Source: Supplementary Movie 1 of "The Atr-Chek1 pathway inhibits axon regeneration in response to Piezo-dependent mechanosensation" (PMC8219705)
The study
The authors cut axons of sensory neurons in Drosophila larvae with a two-photon laser and test whether the Atr-Chek1 kinase pathway, known from the DNA damage response, affects axon regrowth and recovery of function.

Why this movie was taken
It is part of the behavioural test of touch sensation. It shows a wild-type control larva 8 h after laser injury, made at 72 h after egg laying, of class III da (touch-sensing) axon bundles from thoracic segments T1 and T2, where they enter the ventral nerve cord. The larva is touched with an eyelash on the injured segments (T1, T2) and on segments whose axons were not cut (T3 and abdominal A1). Printed labels give the segments touched and the authors' score: 0 no response, 1 stop, 2 recoil or turn, 3 one step back, 4 two or more steps back. No fluorescent marker is described for this view. Frame interval, scale and touch strength are not stated.

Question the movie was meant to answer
How does a control larva respond to gentle touch on each set of segments 8 h after the injury?

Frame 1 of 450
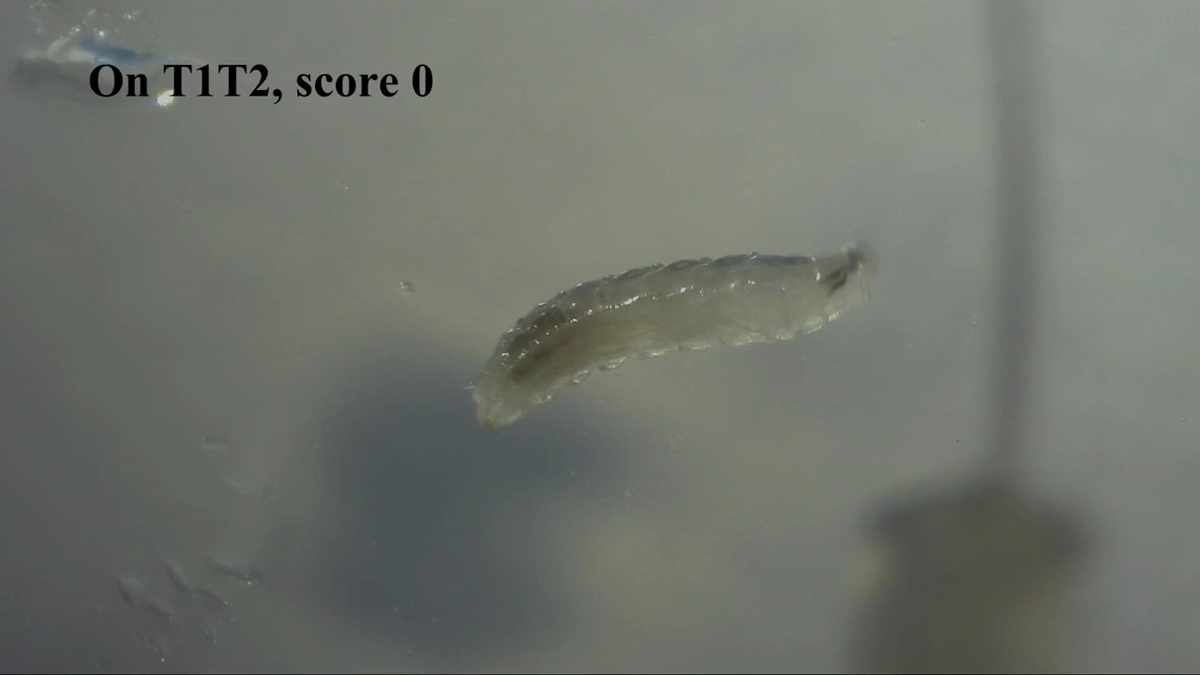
Gentle touch in this larva is detected mainly by class III da neurons, whose dendrites spread beneath the epidermis of each segment. In other work, removing these neurons largely abolishes backward crawling after an eyelash touch to the head (PMC7605633), although chordotonal organs and class IV da neurons also help sense gentle touch (PMC3514245). Stretch of class III dendrites opens mechanosensitive channels, notably NompC, and the spikes travel along the axon into the ventral nerve cord. There, interneurons recruit motor circuits that halt the forward crawling wave, turn the head or launch backward waves, which is what the 0-4 score grades.

The laser cut the T1 and T2 axons where they enter the cord, so skin and dendrites there may still sense touch while their message fails to reach central circuits. Touching T3 and A1, whose axons were spared, tests whether the remaining circuit and muscles still work. At 8 h, little functional regrowth would be expected, though behaviour alone cannot show the axons.

The larva is intact and gently curved. Its head is probably the tapered end nearer the blurred probe, judging by the dark mouthparts showing through the cuticle, and the opposite, orange-tipped end probably carries the posterior spiracles. The probe is not touching it, so the printed T1T2 score of 0 announces the authors' result for a touch not yet seen. One still cannot show whether it is crawling.

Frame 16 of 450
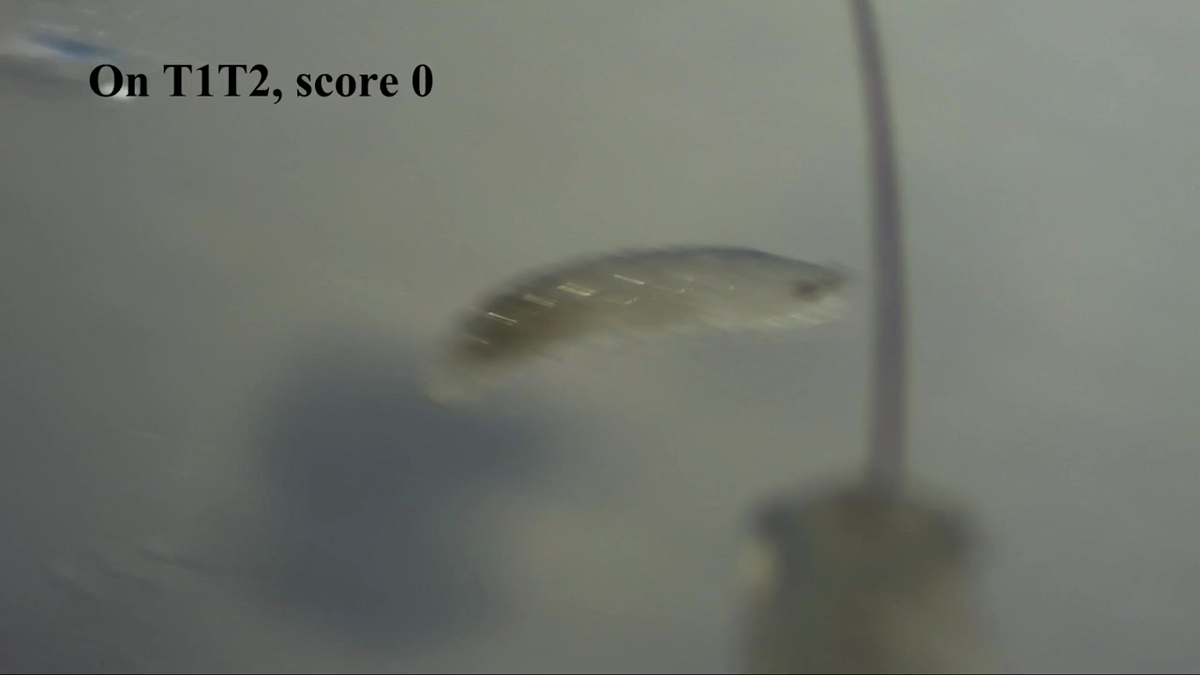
The larva is exploring with its head: the anterior segments swing from a bend to one side into line with the trunk and lengthen toward the eyelash, while the tail stays in place and no peristaltic wave runs along the body. This is probably a spontaneous head sweep, made by uneven contraction of left and right anterior body-wall muscles, since it begins before the hair arrives. The dark mouth hooks now show clearly at the leading tip, confirming that end as the head.

The hair then overlaps the head tip, and the mouth hooks slip back by only about three hundredths of a body length before holding still, without any turn. So slight a movement could be the relaxing end of the sweep as easily as a faint flinch, and it fits the score of 0. The overlap is at the extreme tip and the hair is blurred, so firm contact with T1 or T2 is not established, and the cut axons cannot yet be credited with the silence. The final backward jump is not a recoil: marks on the substrate shift even farther than the larva, so the animal itself has edged forward by about a twentieth of its length.

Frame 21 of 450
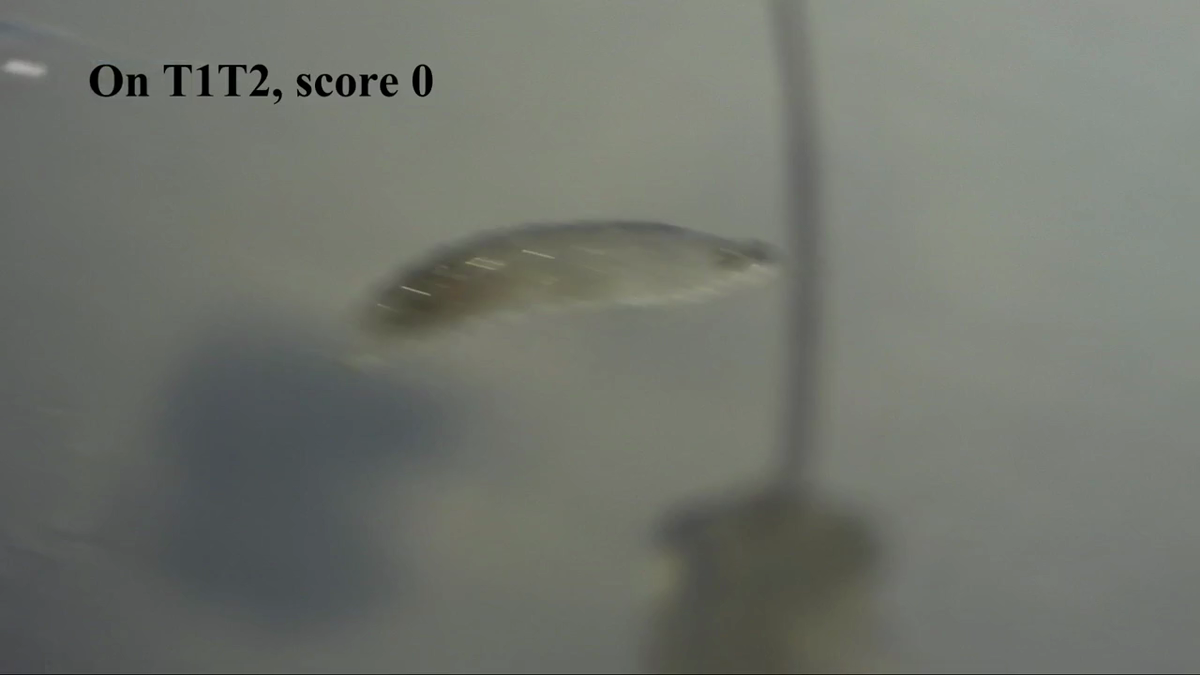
The larva keeps reaching forward with its head, and it neither recoils nor turns. The anterior segments narrow and stretch slightly, carrying the mouthparts to the tip, so the small gap to the eyelash nearly closes. This is probably a head extension, in which anterior body-wall muscles squeeze the body fluid forward, and it could be a pause between head sweeps as easily as the start of a stride. No contraction wave is visible in the trunk, so the whole body's shift, which its shadow and the hair roughly share, is mostly a change of view rather than backward crawling.

The hair now lies at or just beyond the head tip, still short of any clear indentation of T1 or T2. The absence of withdrawal agrees with the score of 0, but it could simply mean a weak or missing stimulus. Contact at the very tip would also engage head sense organs, whose separate nerves were not the laser's target.

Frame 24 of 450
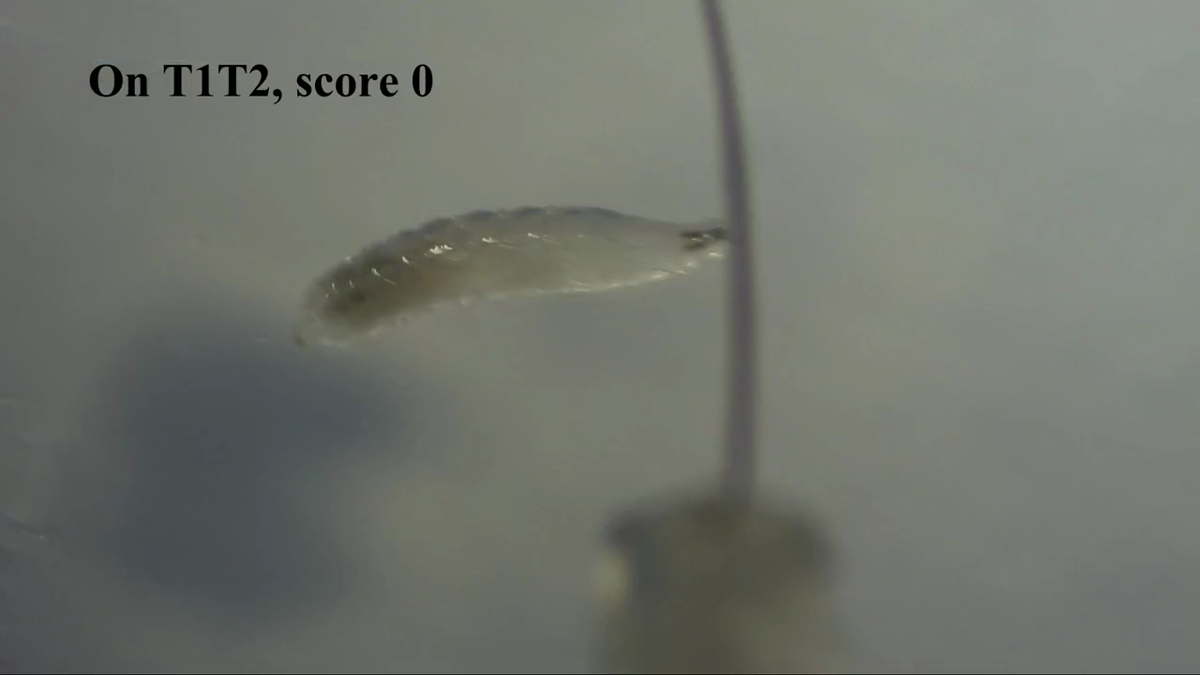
The larva keeps its head extended against or just beside the eyelash and gives no visible withdrawal. The small gap at the head tip has closed, yet the mouthparts stay at the leading end, the anterior segments neither shorten nor bend away, and no backward wave starts in the trunk. The body, its shadow and the hair slide together, so this shift is a change of view rather than a step back. The segment folds and mouth hooks look crisper only because focus improved.

The lack of recoil still fits a score of 0, and is what would be expected if T1 and T2 touch signals cannot reach the motor circuits. It remains weak evidence: the cuticle is not visibly dented, contact is at the mouth end rather than clearly on T1 or T2, and a slow reaction could still follow. Because no forward crawling wave was running, a "stop" response (score 1) would also be hard to tell from none here.

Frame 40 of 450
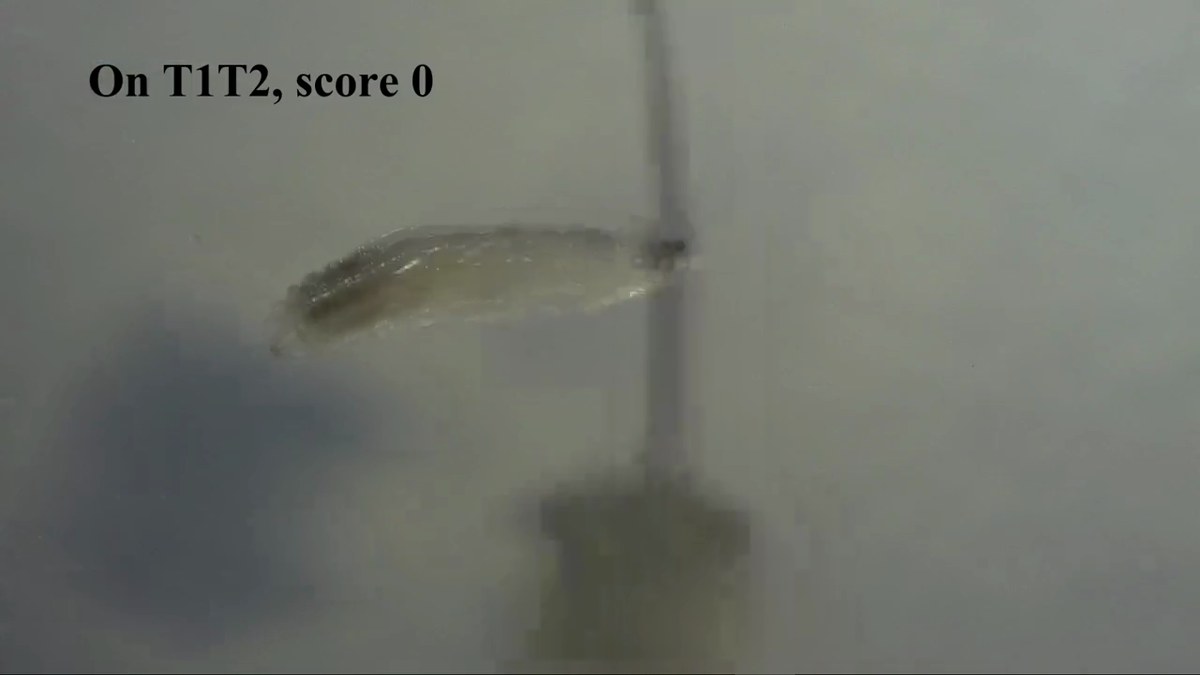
The larva holds its head out and still for most of this interval. It does not turn, shorten or start a body wave while the eyelash stays beside the mouthparts, which suggests a pause between head sweeps. Only at the end does the hair move toward the larva, more than the view itself shifts, so that the mouthparts now overlap it. This is probably when the touch itself begins, so the earlier stillness should not be counted as failure to respond to it.

The head has not recoiled or bent away. The body looks slightly shorter and flatter, but blur and compression make that too uncertain to call a retraction. If the hair is pressing on T1, class III dendrites there could still be firing while their cut axons fail to deliver the signal. Overlap remains at the mouth end, however, and the dark mouthparts show over the hair, so firm pressure on T1 or T2 is unproven. A response could still follow in the next frames.

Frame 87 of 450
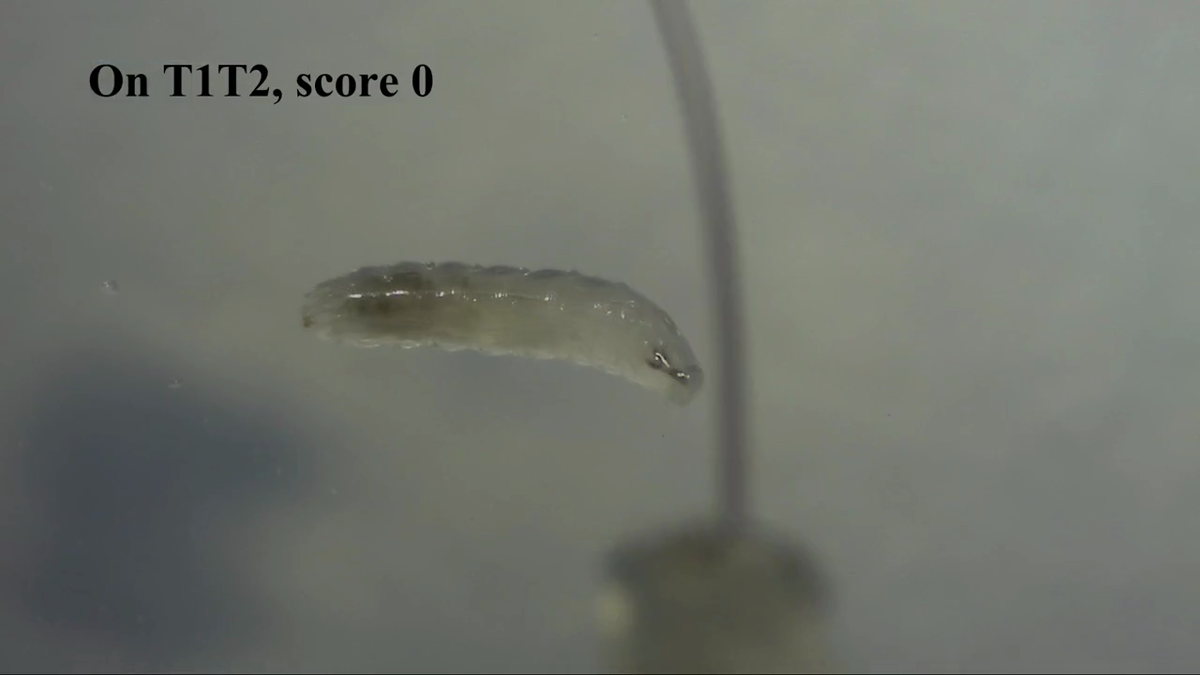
The larva goes on exploring under the eyelash and then turns its head, but it does not back away. The hair first overlaps a short, tilted, rounded head. The head then straightens and pushes out past the hair, so that for a few frames the hair lies about a quarter of a body length behind the tip, probably level with T3 or A1 rather than T1/T2. No retreat follows, but the hair is blurred, so it may be lifted clear of the skin.

The hair next slides forward onto the mouth hooks and stays there. The head remains narrow and extended at first; then the soft lobes unfold around the hooks while the tail creeps forward by less than a tenth of a body length, as in a stride beginning.

The head now bends sharply to one side. The bend starts while the hair still lies over the mouth hooks and deepens as the hair slides off the tip. The anterior segments curve without pulling back and the tail takes no backward step. A turn can score 2 on the authors' scale, so their score of 0 implies they judged it a spontaneous head sweep. Its timing under the hair leaves a touch-evoked turn, through spared head sense organs or neighbouring segments, equally possible. The missing retreat fits T1/T2 signals failing to reach the cord's retreat circuits, although cut axons cannot be seen here.

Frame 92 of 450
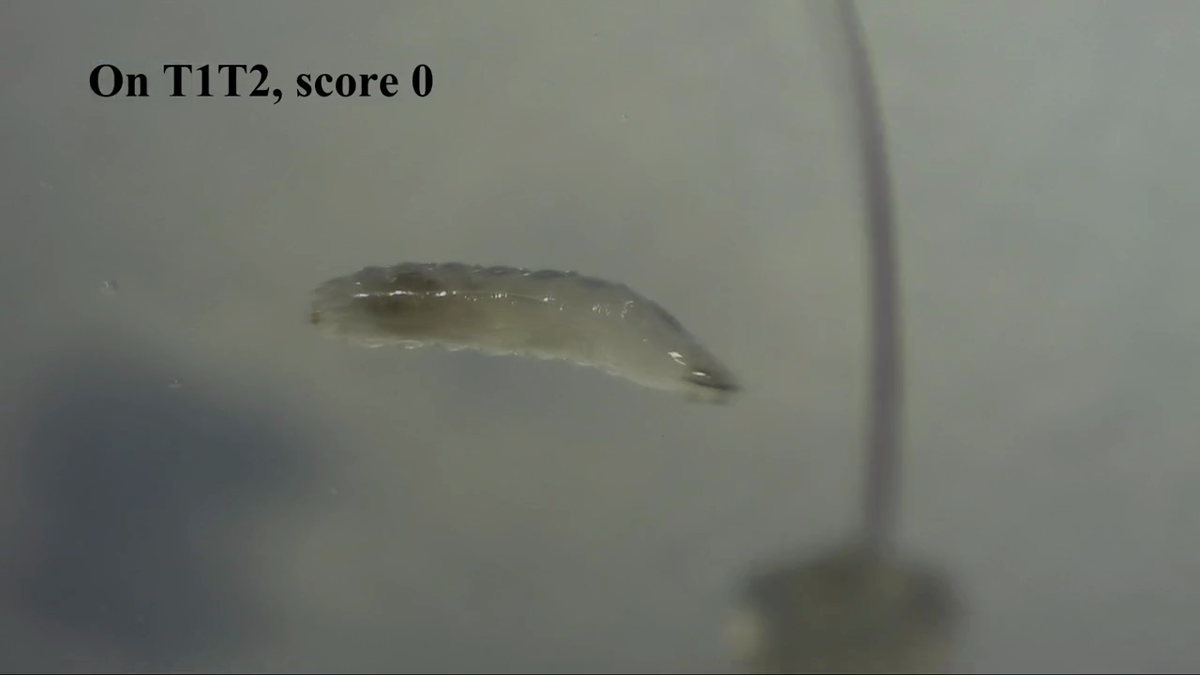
The larva resumes reaching forward once the eyelash has left it. While the hair is being pulled away, the head stays bent and nearly still. Then, in a single frame step, the anterior segments lengthen and narrow, the sharp bend partly opens, and the mouth hooks are carried to the very tip. The tail also creeps slightly forward against fixed marks on the substrate, so this is real movement of the animal. Together these suggest the start of a forward stride: in other work on crawling larvae, the tail and gut advance early in the stride while the head is pushed forward. No travelling contraction is clear yet, so a simple head extension remains possible.

The larva still shows no backward step. Its reach toward the departing hair makes a delayed retreat less likely and fits the score of 0. It also shows that the anterior muscles and their motor supply work, so paralysis of the head would not explain the silence.

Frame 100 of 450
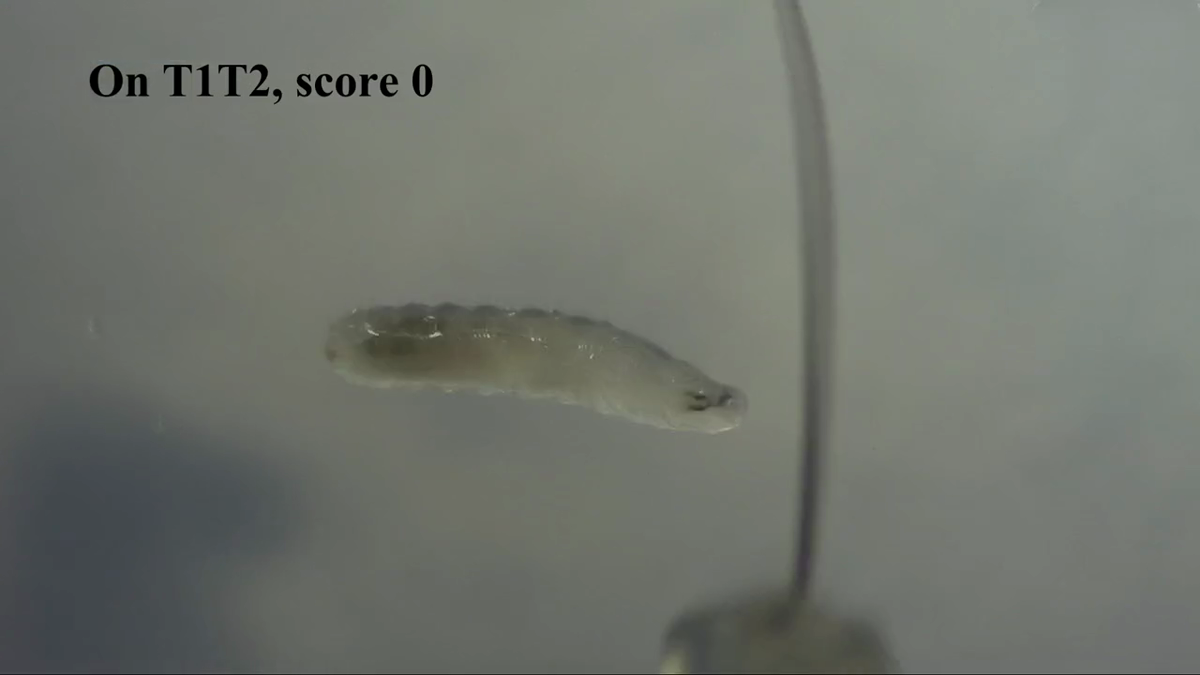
The larva is moving forward, not retreating. Measured against fixed marks on the substrate, its tail and head have both advanced by a small fraction of a body length while total length hardly changed. This strengthens the earlier idea of a stride starting: body-wall muscles probably draw the tail up as internal fluid and gut press the head outward. No contraction wave can be followed through the trunk, so a full stride is not shown.

The head reaches and straightens quickly at first, then nearly stops. By the end, the pointed tip has become broad and rounded, and the paired mouth hooks lie just behind it. The soft head lobes have probably unfolded around partly withdrawn hooks, although head tilt and sharper focus could contribute.

The eyelash ends closer to the head but still clear of it, so this is no new touch test. Continued advance after the earlier contact supports the score of 0.

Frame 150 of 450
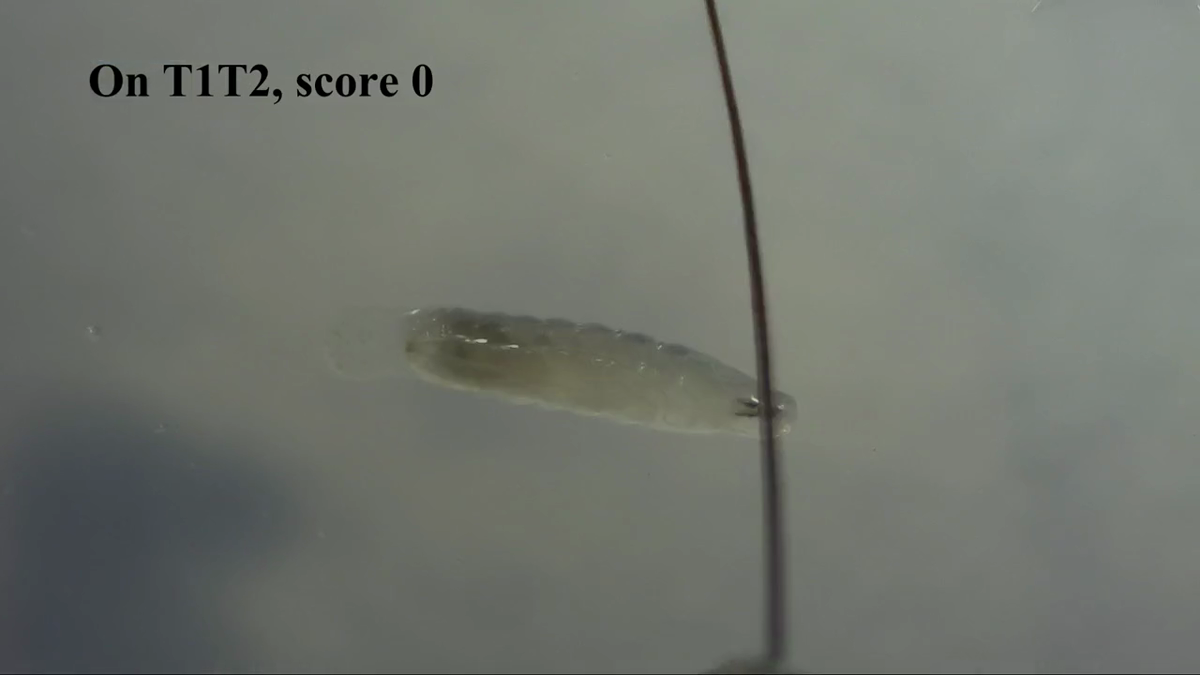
The larva answers a second, better-focused touch by holding its ground and then striding forward. The eyelash lies across the mouth hooks and, briefly, just behind them, near T1. The mouth hooks slide out and back while the soft head lobes change from narrow to rounded, so head and mouthpart muscles stay active. The head does not recoil or bend away, and the tail takes no backward step.

For most of the contact the tail stays in place; it then advances quickly, by nearly a fifth of a body length against fixed substrate marks, leaving a faint print behind. The head gains much less ground and the body shortens, as expected when posterior muscles contract first in a forward wave. The earlier creep was therefore probably not yet this stride.

Forward drive under the hair fits T1/T2 touch signals failing to reach retreat circuits. A brief "stop" is hard to exclude, but the advance had already slowed before contact. Pressure on T2 remains unproven.

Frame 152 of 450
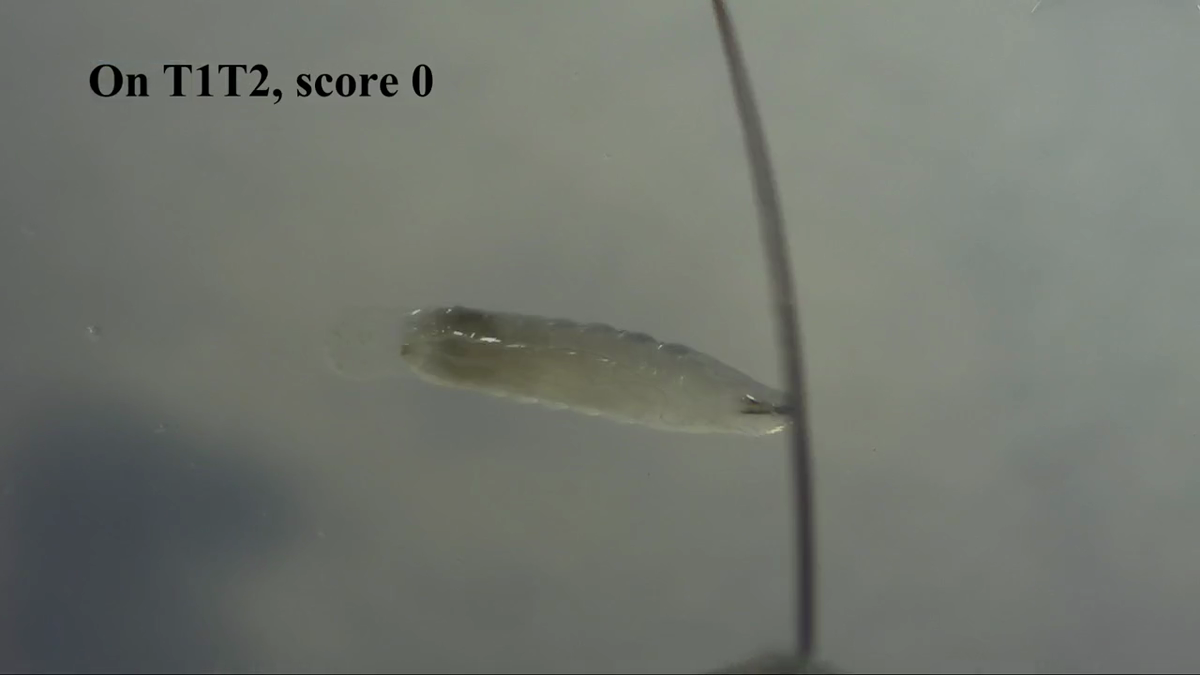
The larva changes the set of its mouthparts and head lobes as the eyelash slides forward off the hook region to the very tip, but it does not retreat. The larva is still at first; then, in a single frame step, the broad, rounded head end becomes tapered and the dark hooks reach almost to the tip. Head muscles have probably pushed the hooks out or folded the soft lobes back. The hair now covers the tip, however, so some of the lobes may only be hidden, or the hair may have dragged them as it moved.

The trunk keeps its shape, with no bend and no visible travelling wave. The tail slips back by only about a hundredth of a body length against fixed substrate marks, more likely slight relaxation after its earlier advance than a backward step. The head's lack of recoil as contact slides away still fits the score of 0, but contact at the tip says little about T1 or T2.

